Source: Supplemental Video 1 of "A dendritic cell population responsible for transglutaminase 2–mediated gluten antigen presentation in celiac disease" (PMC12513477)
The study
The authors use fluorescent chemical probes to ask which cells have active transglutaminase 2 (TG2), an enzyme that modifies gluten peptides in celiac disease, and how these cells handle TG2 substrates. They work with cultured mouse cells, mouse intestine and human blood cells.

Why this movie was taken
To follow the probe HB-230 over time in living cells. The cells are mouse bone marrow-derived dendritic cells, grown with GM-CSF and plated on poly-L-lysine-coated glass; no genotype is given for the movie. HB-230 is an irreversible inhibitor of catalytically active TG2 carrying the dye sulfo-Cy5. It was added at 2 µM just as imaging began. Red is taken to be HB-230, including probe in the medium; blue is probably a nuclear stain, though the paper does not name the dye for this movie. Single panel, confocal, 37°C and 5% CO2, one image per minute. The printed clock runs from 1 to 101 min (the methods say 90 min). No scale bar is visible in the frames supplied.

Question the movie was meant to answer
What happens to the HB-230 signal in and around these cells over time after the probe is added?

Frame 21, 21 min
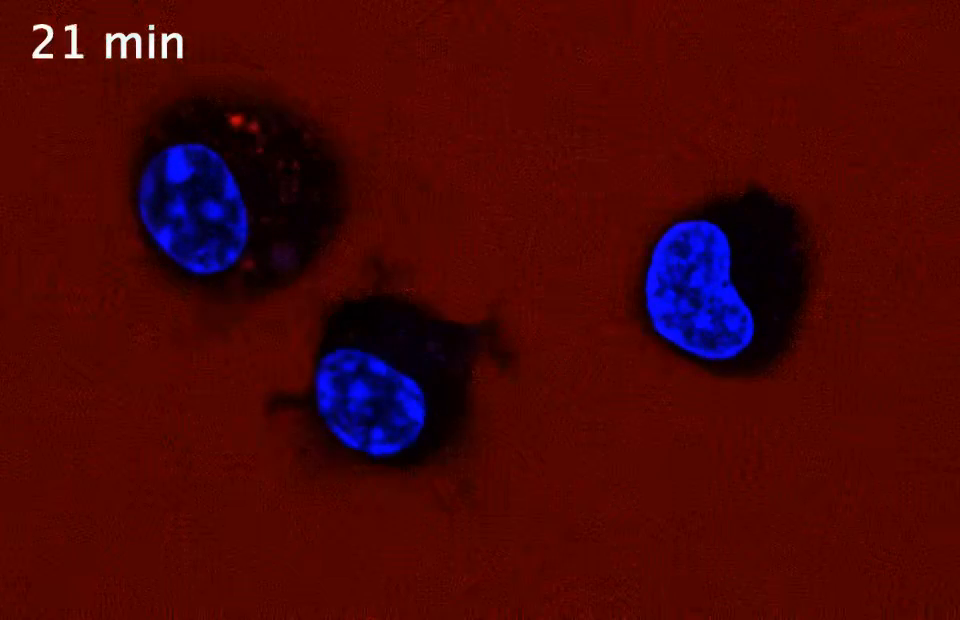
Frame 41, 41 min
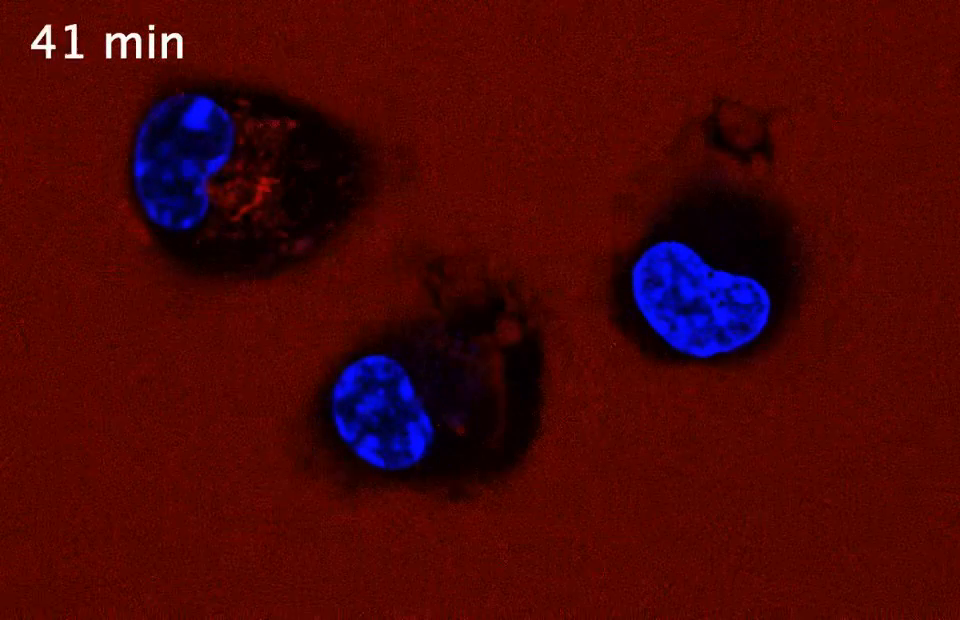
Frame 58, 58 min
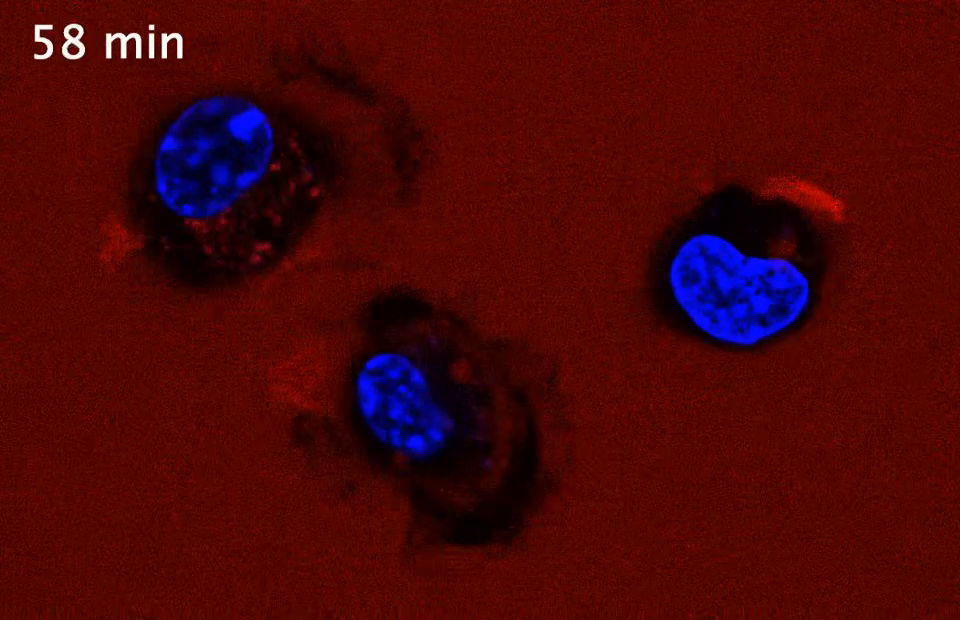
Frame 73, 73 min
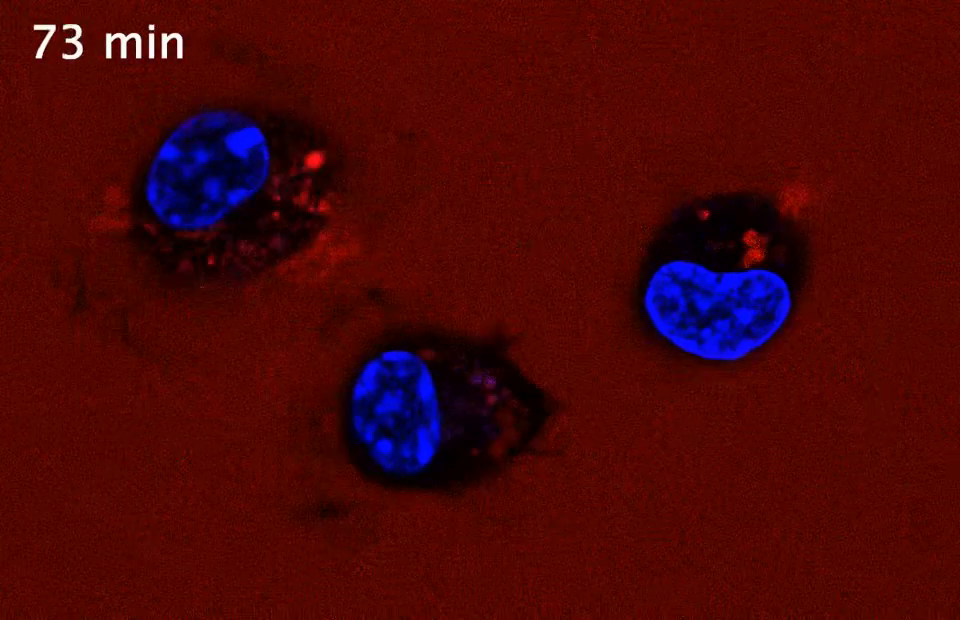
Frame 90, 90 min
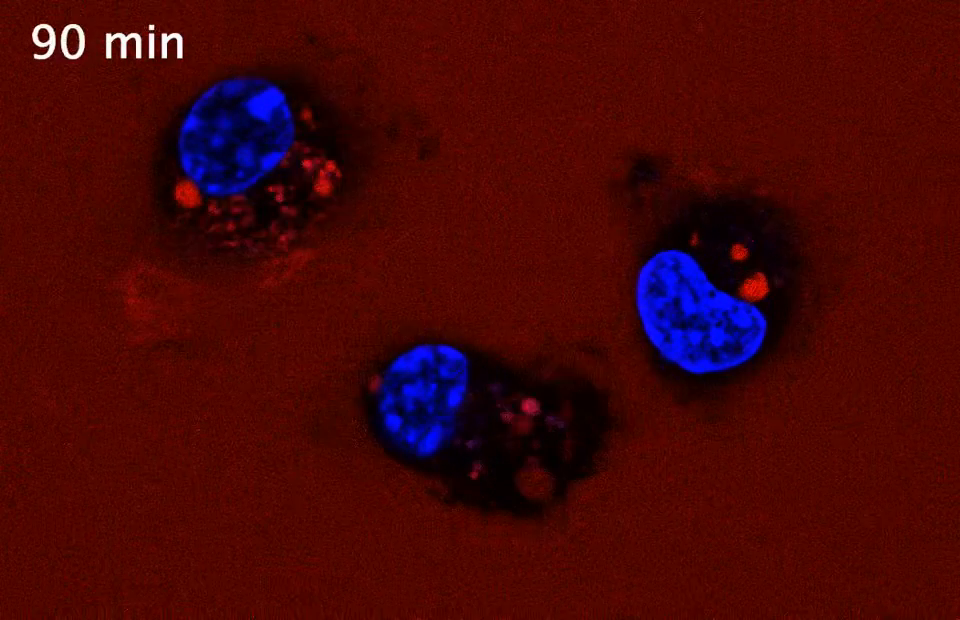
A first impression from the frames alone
Drifting strand-like material binds HB-230 strongly but shows no evident nuclear-stain signal. The frames show pieces entering at 43 min and elongated, band-like material at 46-52 min, among the brightest probe objects at that time. No nuclear-stain signal is apparent in it, while intact cells never show a comparable continuous rim. Inference: it is more likely shed membrane, matrix or a protein aggregate than a DNA-rich fragment. Extracellular calcium favours active TG2, so TG2 on such material could capture the probe, but the anionic sulfo-Cy5 dye could also stick to detached poly-L-lysine or protein. If TG2-dependent, the main target in this culture would be debris, not the living surface.

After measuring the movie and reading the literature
Probe-bright debris drifts in and lodges near cells
In one movie, loose scraps with almost no DNA-stain signal glow with a transglutaminase 2 probe and come to lie beside dendritic cells, but nothing in the movie can tell active enzyme from simple dye stickiness.

The tests that would say why this material glows are missing: free dye, inactive probe, TG2-knockout culture and TG2 blockade. There is one movie, with three cells, and one large piece followed. What follows is therefore a description with a tentative cause.

Seen: from 43 to 52 minutes a folded ribbon enters at the bottom edge, rises about 390 pixels and reaches the cell with the kidney-shaped nucleus. Its red averages 1.4-1.8 times the medium. Its peak exceeds the brightest in-cell pixel in 4 of 14 frames, ties in one and is lower in nine. Its blue is at most 3% of nuclear in 10 of 10 frames, close to cytoplasm though slightly above medium. Free pieces elsewhere stay below 3.5%; automatic masks beside the other two cells reach 15-21%, probably through cell edge, and do not test this cleanly.

After focal gaps at 50 and 53-54 minutes, similar material lies on the same cell's margin until about 88 minutes; that it is the same piece is inferred. Similar objects lie beside all three cells, and isolated ones appear at 20, 27 and 34 minutes.

The claim that living surface lacks a comparable rim mostly holds: 80 of 3,612 sectors around the three cells are bright. I did not sort these into debris and true rim, and bright medium could hide weak labelling. The claim that debris is the main target does not hold: it exceeds the cells' total in 0 of 10 frames, and the upper-left cell alone in only 2 of 10.

Untested: the cause. Non-specific adsorption of dye is my best guess, at about even odds. Probe is present throughout with no wash stated, knockout cells still show faint specks, and one panel of Fig. 2C has an outside clump of probe without evident TG2. Against this, the clump survived washing, the antibody could miss inhibited enzyme, and gut shows probe in wild-type but no evident red in knockout tissue, with matrix probe overlapping TG2. Enzymatic capture remains at about 0.3.

Ingestion is also untested. Lasting vesicles in the contacted cell start at 70 minutes, but vacuoles came earlier, no transfer was seen, and another cell formed vesicles before debris reached it.

The nearest paper is the source itself, which reports extracellular probe in gut matrix; passages read describe only endosomal uptake for this movie. What is new is the arrival and lodging of loose scraps in culture, an ordinary event (established knowledge). Its value is a caution about controls.

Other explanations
1. TG2 on debris covalently captures HB-230, about 0.3. For: extracellular calcium permits activity (established); gut matrix HB-230 overlaps TG2 and collagen, with no evident red in TG2-KO gut. Against: tissue, not culture debris; the one comparable culture clump lacks evident TG2.
2. Precipitated probe, about 0.1. Against: folded sheets that change shape; HB-230 dissolves at 10 mg/mL in PBS, though culture medium was not tested.
3. Living protrusion, about 0.05. Against: it enters from the field edge and crosses about 390 px; thin protrusions viewed are dark.
4. DNA-rich fragment, about 0.05. Against: blue at 3% or less of nuclear in 10 of 10 frames. Not excluded: dye, timing and washing are unstated, and blue is slightly above medium.
5. Display or splice artefact: rejected for 43-58 min; medium stays at 79-85 grey levels and the piece moves coherently. The early fall of medium from 132 to 84 is unexplained.
Side idea, engulfment: sustained bright vesicles in 1 of 3 cells begin at 70 min, after contact. Against: vacuoles at 42 and 57-59 min, no transfer seen in any frame, and the upper-left cell has vesicles before its debris. Cannot tell.

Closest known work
Nearest: PMC12513477 (source, opened by keyword plus figures). Same probe, cells and movie; it reports extracellular HB-230 in gut matrix and shows the unremarked clump in Fig. 2C. Left as new: only the time course of loose bright scraps arriving and lodging beside cells in culture.
PMC3024320 (opened by keyword): irreversible dansyl transglutaminase inhibitor in osteoblasts labels membrane FXIIIA, while abundant surface TG2 appears unreactive; its warhead-free analogue labels no protein on blots, the type of control missing here. Fixed cells, no drifting debris in passages read.
PMC13437925 (opened by keyword): TG2/LRP1 review; says dendritic cells phagocytose debris; nothing on labelled debris in passages read.
PMC10454375 (opened by keyword): fluorescent TG2 inhibitors; nothing on debris in passages read.
PMC7690626 (search opening only): sulfo-Cy5 and biodistribution; a lead only. Searches on debris or dye adsorption gave no match.

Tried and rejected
'Debris is the main target': its integrated red exceeds the three cells' total in 0 of 10 frames (43-52) and the upper-left cell alone in 2 of 10 (46, 49), by a rough measure with different baselines and edge glow. Debris as vesicle source: no transfer seen. Living protrusion and splice: rejected. Time course of labelling: uninformative because of threshold bias. A check's outside-material curve was zero everywhere through a coding error and is replaced by a check. An earlier rim test covered one sector of one cell; a check widens it to three cells and shows 80 bright sectors, unsorted. My first report said the piece matches the brightest vesicles at 46-49 min; it ties only at 49 and is dimmer at 46-48.

